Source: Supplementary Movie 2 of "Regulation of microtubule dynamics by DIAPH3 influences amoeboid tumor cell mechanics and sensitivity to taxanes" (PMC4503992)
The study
The authors reduce the formin DIAPH3, a cytoskeletal regulator, with shRNA in cultured human tumour cells. They examine microtubules, the forces cells exert on their substrate, and responses to drugs that target microtubules.

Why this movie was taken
It is one of four live recordings of DU145 human prostate cancer cells, two with control shRNA (Movies 1, 2) and two with DIAPH3 shRNA (Movies 3, 4). This one is most likely control shRNA, but that is not certain. Cells were infected with CellLight emGFP-tubulin, which labels tubulin and so microtubules; it is shown in greyscale, brighter meaning more signal. Single panel, spinning disc confocal, 100x objective, no drug mentioned. One frame every 3 s, 41 frames, about 2 min in total. Scale bar 10 µm.

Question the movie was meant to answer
How do individual microtubules behave over time in these cells, and does their length change?

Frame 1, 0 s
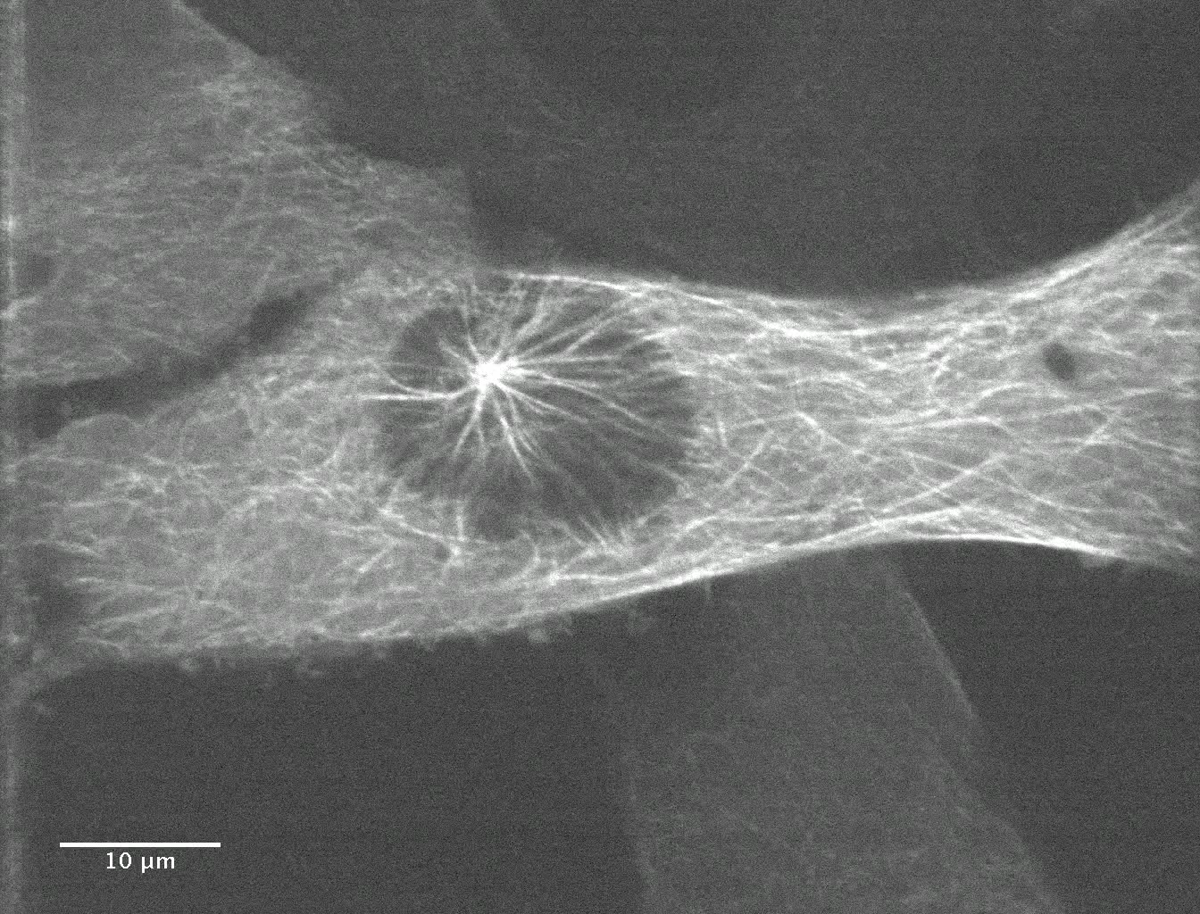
This DU145 cell is in interphase, with a microtubule array organised around one centrosome. A bright focus, probably the centrosome or an unresolved centrosome pair, lies over the nucleus, which shows as a dark oval because it excludes tubulin. Microtubules radiate from it across the nuclear surface, most likely with minus ends anchored there and plus ends outward, though emGFP-tubulin does not report polarity. The dense cytoplasmic network and lack of a spindle argue against mitosis.

In the narrow part of the cell, microtubules run mostly along the long axis, crossing at shallow angles, and gather into bright bundles beside the concave edges. Such tracks carry cargo and help maintain an elongated shape. Neighbouring cells are dimmer, probably because they took up less of the reporter, and diffuse signal between filaments includes free tubulin and out-of-focus polymer.

In other cells, plus ends add GTP-tubulin, then switch to rapid shrinkage (catastrophe) and sometimes regrow (rescue). Formins of the DIAPH family nucleate actin and can also stabilise microtubules, so losing DIAPH3 might alter this behaviour. This recording, probably the control, should show the baseline. A single frame cannot tell growing from shrinking or paused ends; the sparser filaments in the narrow region are the best places to watch.

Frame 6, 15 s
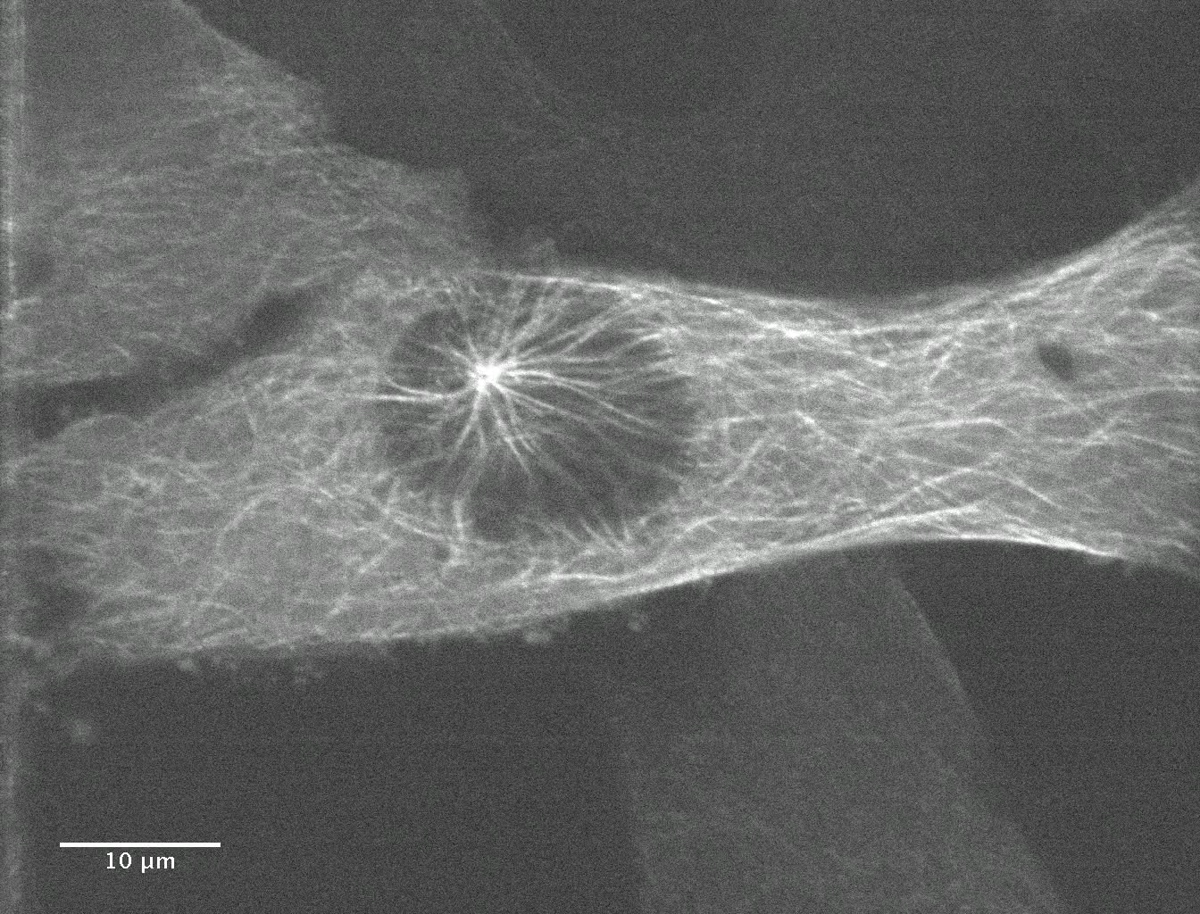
The cell is shifting individual microtubules while its overall array holds steady. Over these 15 s the centrosome stays in place over the nucleus, its main radiating microtubules persist, and the bundles along the concave edges keep their course, so the framework outlasts the rearrangements within it.

The clearest change is in the narrow region, where two nearly straight microtubules cross in an X. They keep that shape until 12 s, then within one 3 s step the middle of the ascending filament bows sideways by about 0.4 µm, so that by 15 s it and its neighbour look like a low arch. Signal remains along the filament's old outer end, so this is more likely bending, pushed by motors or by compression, than one end shortening while another filament grows in.

Below the centrosome, a microtubule now runs more continuously to the nuclear margin. The gain of roughly 3 µm fits plus-end growth rates in other cells, but a filament tilting into the thin optical section would look the same. No single end can yet be followed through a clear catastrophe or rescue.

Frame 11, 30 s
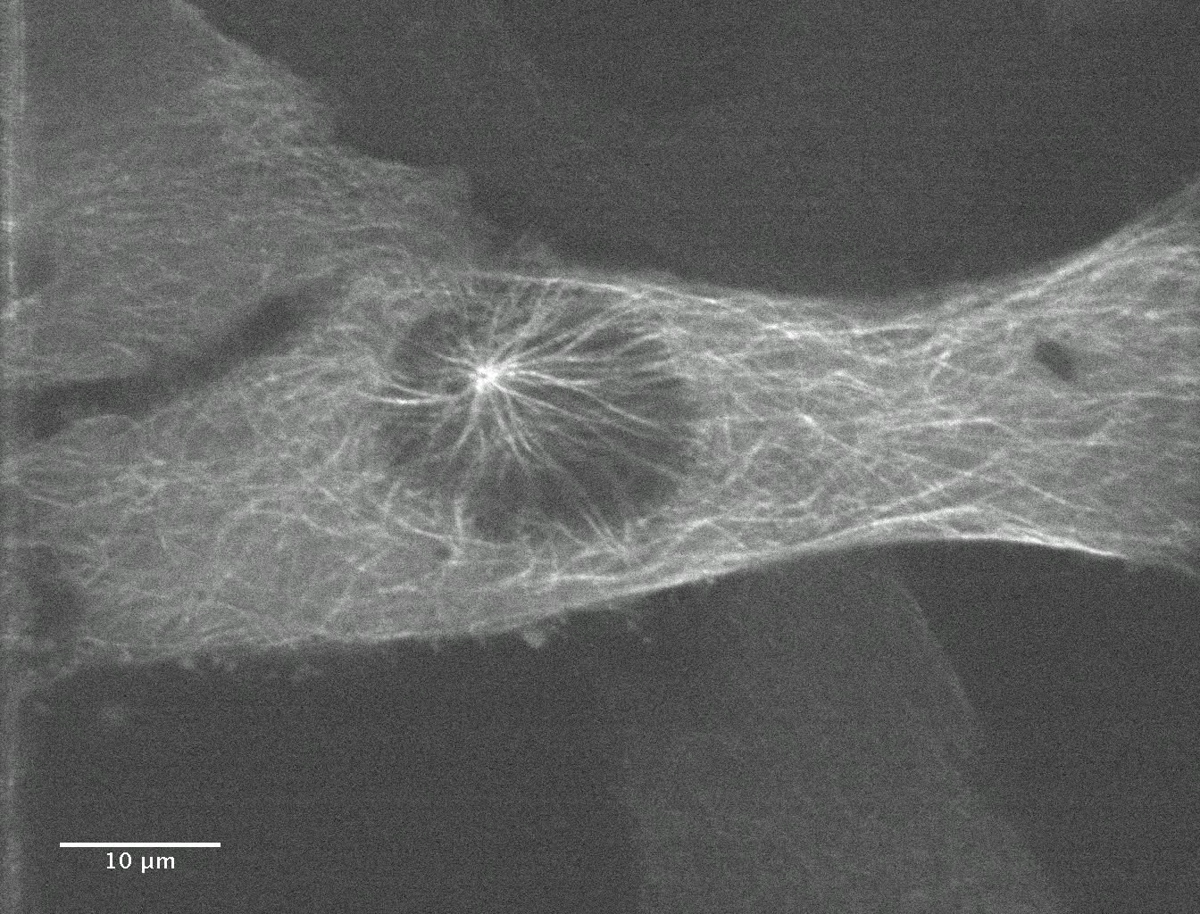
The cell's microtubules bend and recoil within a steady framework. In the narrow region, the ascending filament that had bowed by 15 s is most of the way back by 18 s and on its old straight course by 21 s, so the X returns and no length need have changed. In other epithelial cells, motors bend microtubules against transient pinning points, and release lets the bend relax [PMC4790857]; a recoil this quick would suit that, although motors are not seen here. The descending filament does not simply return: its far part lies 0.3-0.5 µm nearer the upper edge through much of the interval. Its nuclear side was already traceable at the start and gains no clear length.

Along the lower concave edge, a short strand under the main bundle becomes brighter and curves more steeply onto the margin, clearest around 24-30 s, suggesting lateral forces or compression by the crowded network.

Over the nucleus, some microtubules radiating toward the narrow end become slightly easier to trace. Plus-end growth or a small focal shift could explain this; no clear catastrophe or rescue can be followed.

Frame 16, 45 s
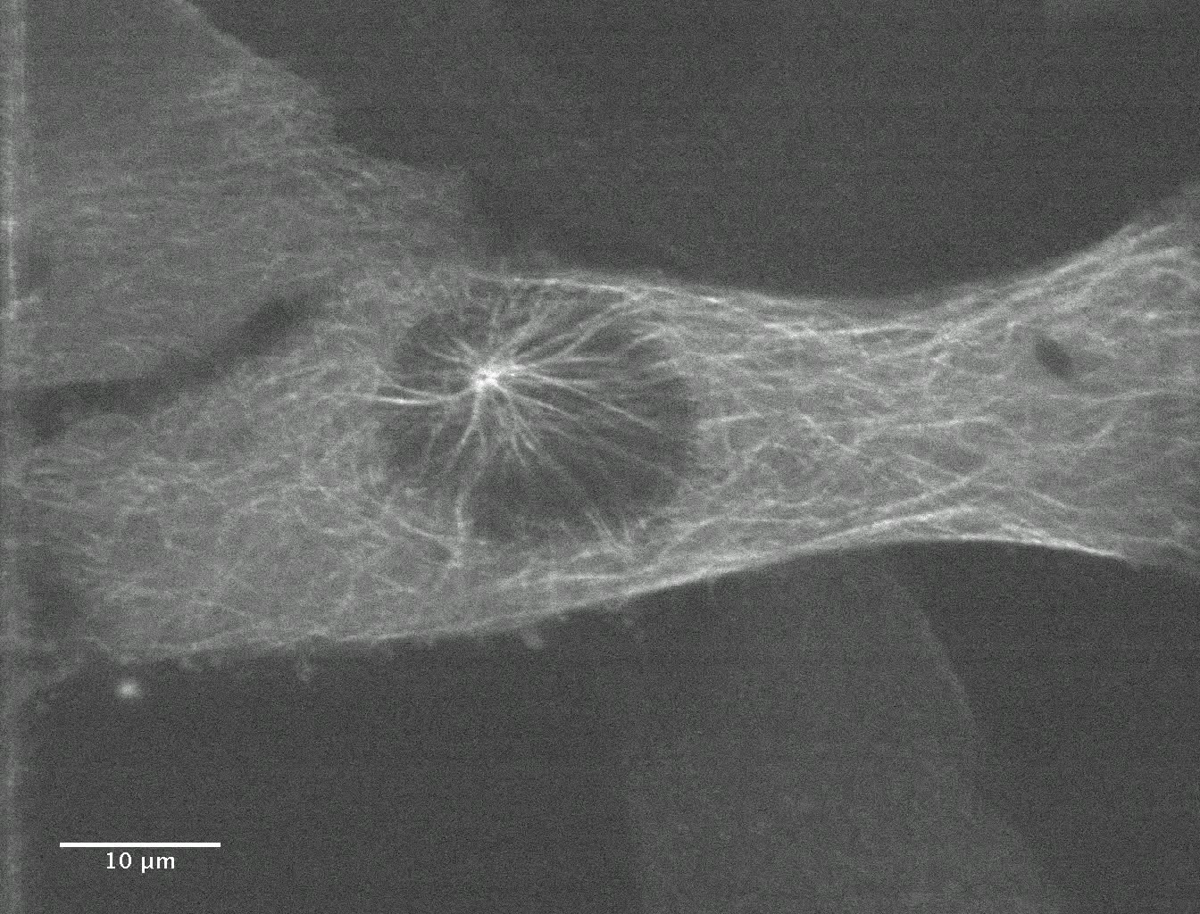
The cell keeps its array but is shifting the crossing in the narrow region. The X stays recognisable through 45 s, yet its filaments are not fixed. From about 39 s the ascending filament loses definition over its outermost 2 µm, beyond the crossing, while its remaining part drifts 0.1-0.2 µm toward the lower edge, and the descending filament moves the same way at the crossing. The outer piece may have shortened by catastrophe, but because the rest of the filament moves with its neighbour, bending or tilting out of the thin optical section is at least as likely.

Below the nucleus, a faint curved continuation about 3-4 µm long leads from the lower margin toward the cell edge at 36-42 s, and its outer half is lost by 45 s. This could be a plus end growing out and shrinking back, or a filament passing briefly through focus; its weak contrast does not decide.

Over the nucleus the long radial microtubules toward the narrow end remain. The edge bundles persist too, as expected if they are longer-lived polymer, though a bundle can keep its shape while its individual microtubules turn over.

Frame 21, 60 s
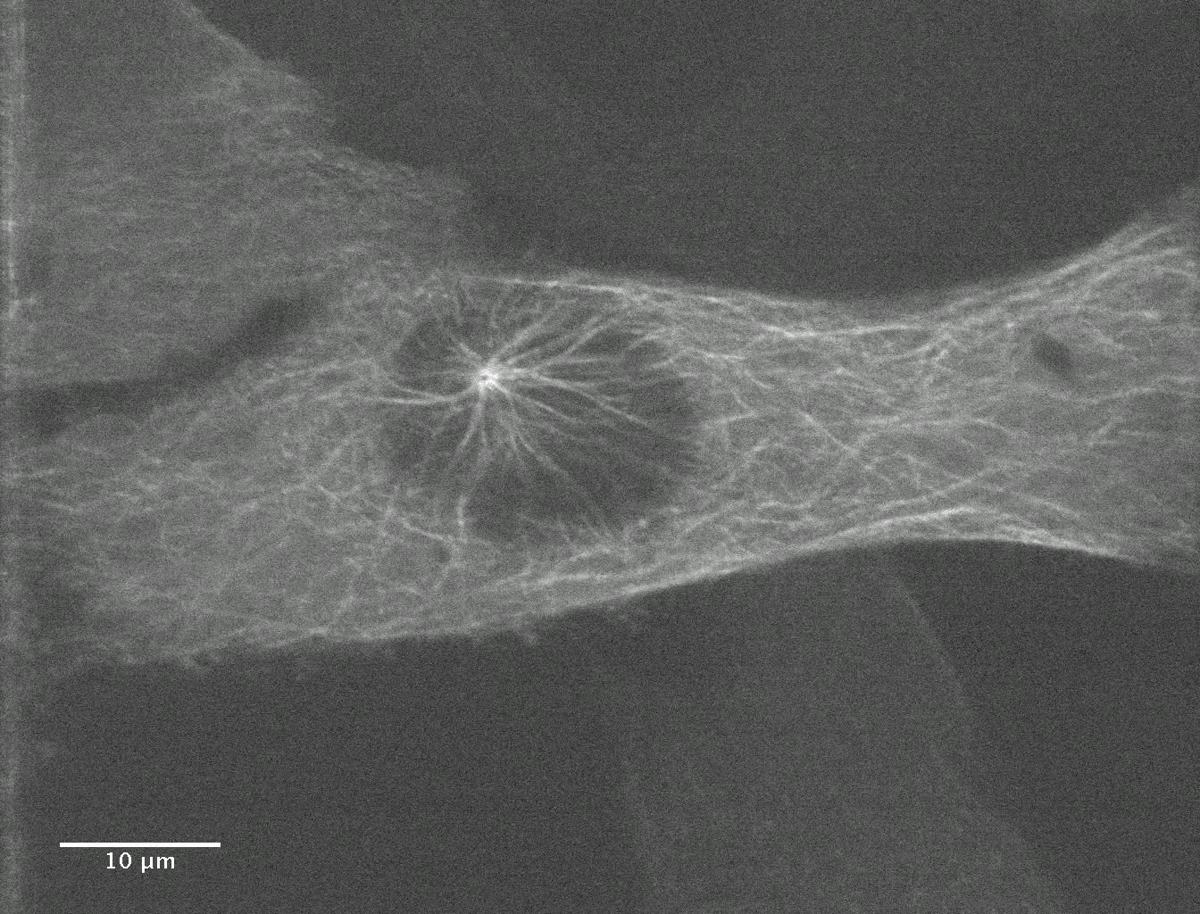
The cell is bending individual microtubules, and some now reach further than before, while the array around them holds. In the narrow region, the outer part of the ascending filament settles on a course about 0.4 µm closer to the lower edge. By 60 s it reaches about 1 µm past its former end. Most of this is probably the same polymer swung sideways, with a little growth possible.

Closer to the nucleus, a slanted segment again crosses the descending microtubule, clearest from 54 s. A fainter line lay there near 30 s, so existing polymer returning to focus or bending is more likely than new growth. From about 54 s the descending microtubule itself becomes traceable roughly 2 µm beyond this crossing. In other epithelial cells labelled with GFP-tubulin, plus ends grow on average 8.5-11.5 µm/min, or 2-3 µm in 15 s [PMC3610906], so growth would fit, although faint signal already lay along part of that path.

Over the nucleus, the centrosome and most of its radiating microtubules stay put. The microtubule at the lower nuclear margin dims where it crosses other filaments, but its continuation beyond the margin is at least as distinct as before, so it has not shortened.

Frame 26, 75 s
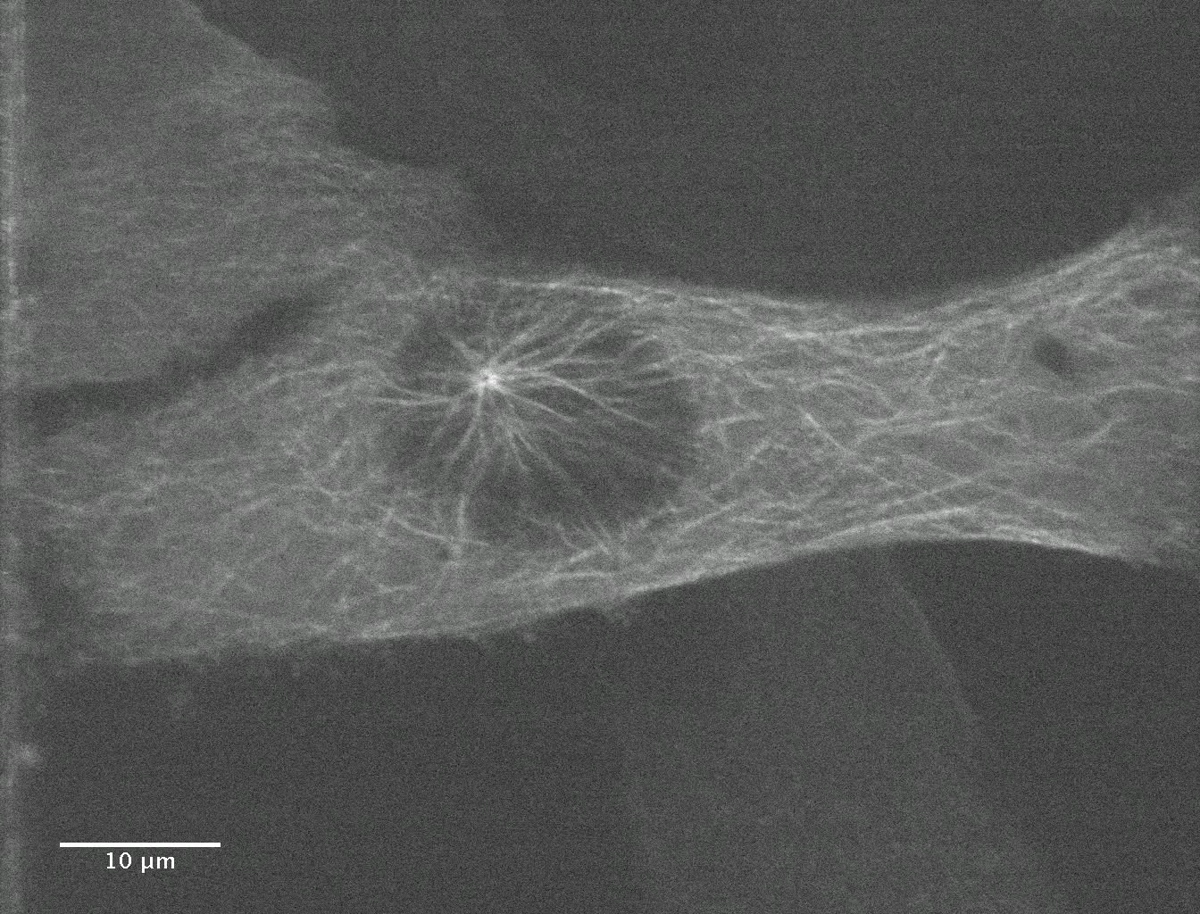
The cell now gives its best evidence for microtubule lengthening, while the array stays stable. In the narrow region, the descending microtubule beside the nucleus extends past the upper crossing until, by about 72 s, it is traceable some 3 µm beyond it. Since 51 s its visible end has advanced at roughly 10 µm/min, close to mean plus-end growth for GFP-tubulin in other epithelial cells [PMC3610906]. The ascending filament of the lower X also becomes faintly visible further out, by 75 s about 2-3 µm past its former end, though with gaps. Growth is a reasonable reading of both, but existing polymer settling into the thin optical section is not excluded.

Nearer the upper edge, a smooth arch about 5-6 µm across stands out from about 69 s. Such a curve usually means that a filament is under load, perhaps from motors or from growing against a crosslinked obstacle. The lower X and the edge bundles persist.

Below the nucleus, a faint continuation of the margin filament comes and goes, and by 75 s it can be followed most of the way to the lower edge. Its loss and return within seconds make a focus change as likely as rescue and regrowth.

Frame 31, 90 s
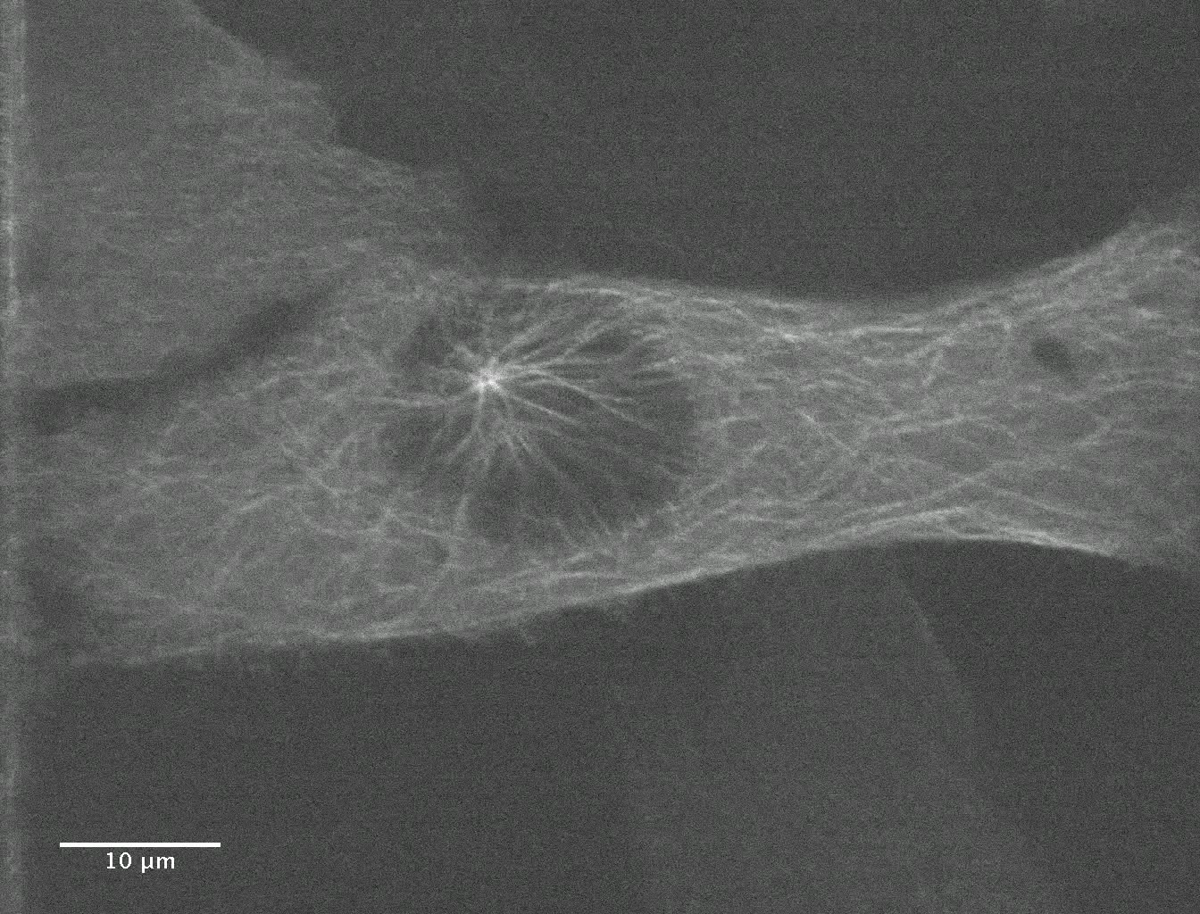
The cell keeps bringing microtubules into new courses within a stable array. Below the nucleus, a second, straight filament continues the margin filament toward the lower cell edge. It is faint at 78 s, approaches the edge by 81 s and reaches it at 84 s, about 4 µm beyond the margin; it fades along its whole length at 87 s and is gone by 90 s. A catastrophe should remove it from the tip inward, and both its advance and its loss are faster than mean rates for GFP-tubulin in other cells [PMC3610906], so a filament passing through the optical section is more likely than growth and shrinkage.

In the narrow region, the ascending filament of the X runs by 84 s without a clear gap into a slanted segment further out, extending the earlier gain. Beneath the X, a strand along the lower edge bundle separates more clearly as a curved branch. The tight arch loses definition.

In the broad region, an arc of roughly 7 µm stands out from about 84 s; a similar arc was faintly present early on, which favours existing polymer returning to focus. The centrosome stays put. Several filaments look dimmer at 90 s, but that frame is softer overall, so this is not catastrophe.

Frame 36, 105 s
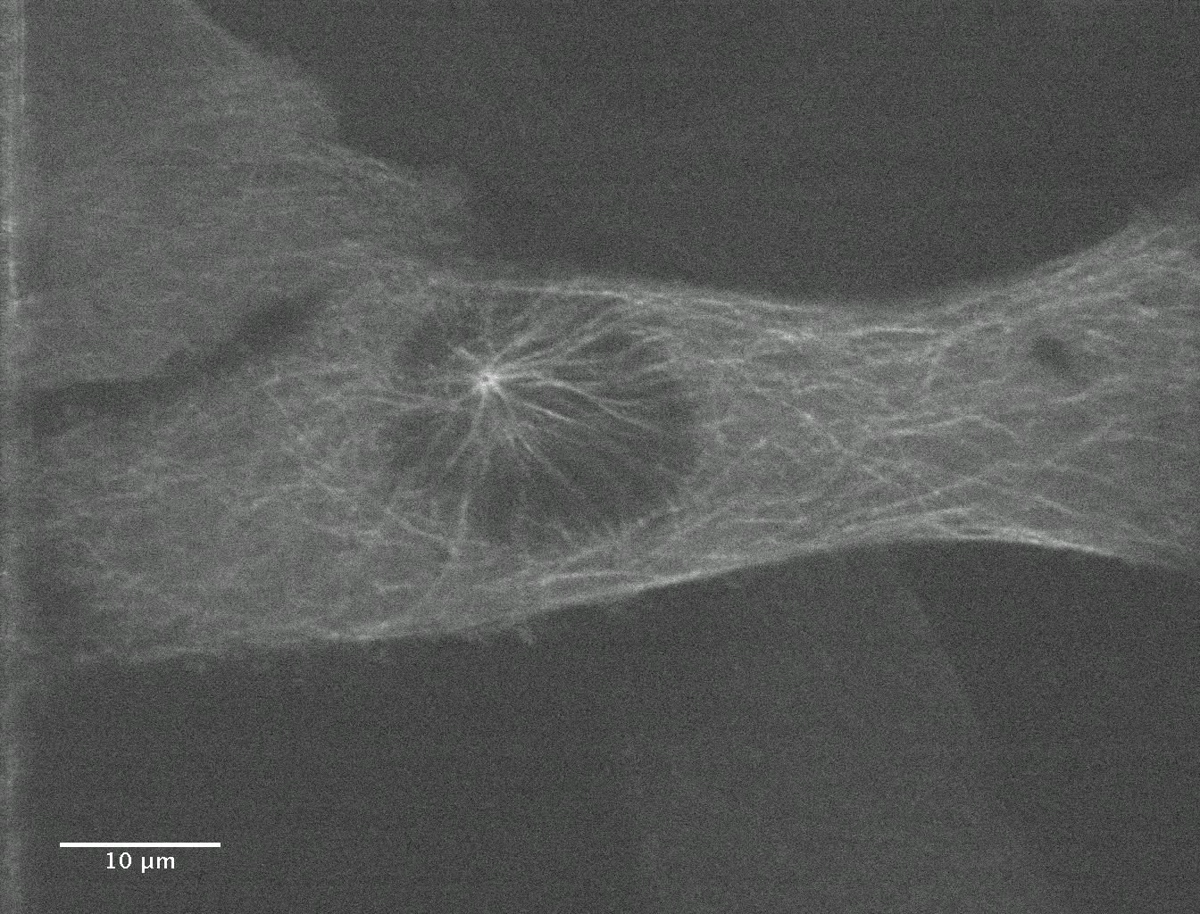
The cell's recently lengthened microtubules hold their new extent within a stable array. In the narrow region, the descending microtubule beside the nucleus, faint past the upper crossing at 90 s, is traceable there again from 93 s and ends near where it did at 72-84 s. It therefore shows no further net growth, and its dimming at 90 s was not a catastrophe. A pause or an obstacle could hold its end there. The ascending filament of the lower X keeps most of its gained length. Above the X, a gently wavy microtubule keeps its course, with its far end curving toward the lower edge, consistent with sideways load or an obstacle.

The lower edge bundle is remodelling: beneath the X, the curved branch brightens while the main inner strand weakens. Polymer may be shifting between strands, or individual microtubules in the bundle may be turning over.

In the broad region, the 7 µm arc fades while other filaments near the nucleus become clearer, favouring exchange through the focal plane over net loss. The microtubule to the lower nuclear margin is distinct again from about 96 s, and by 105 s a faint curved continuation leads from it nearly to the lower edge. The centrosome persists.

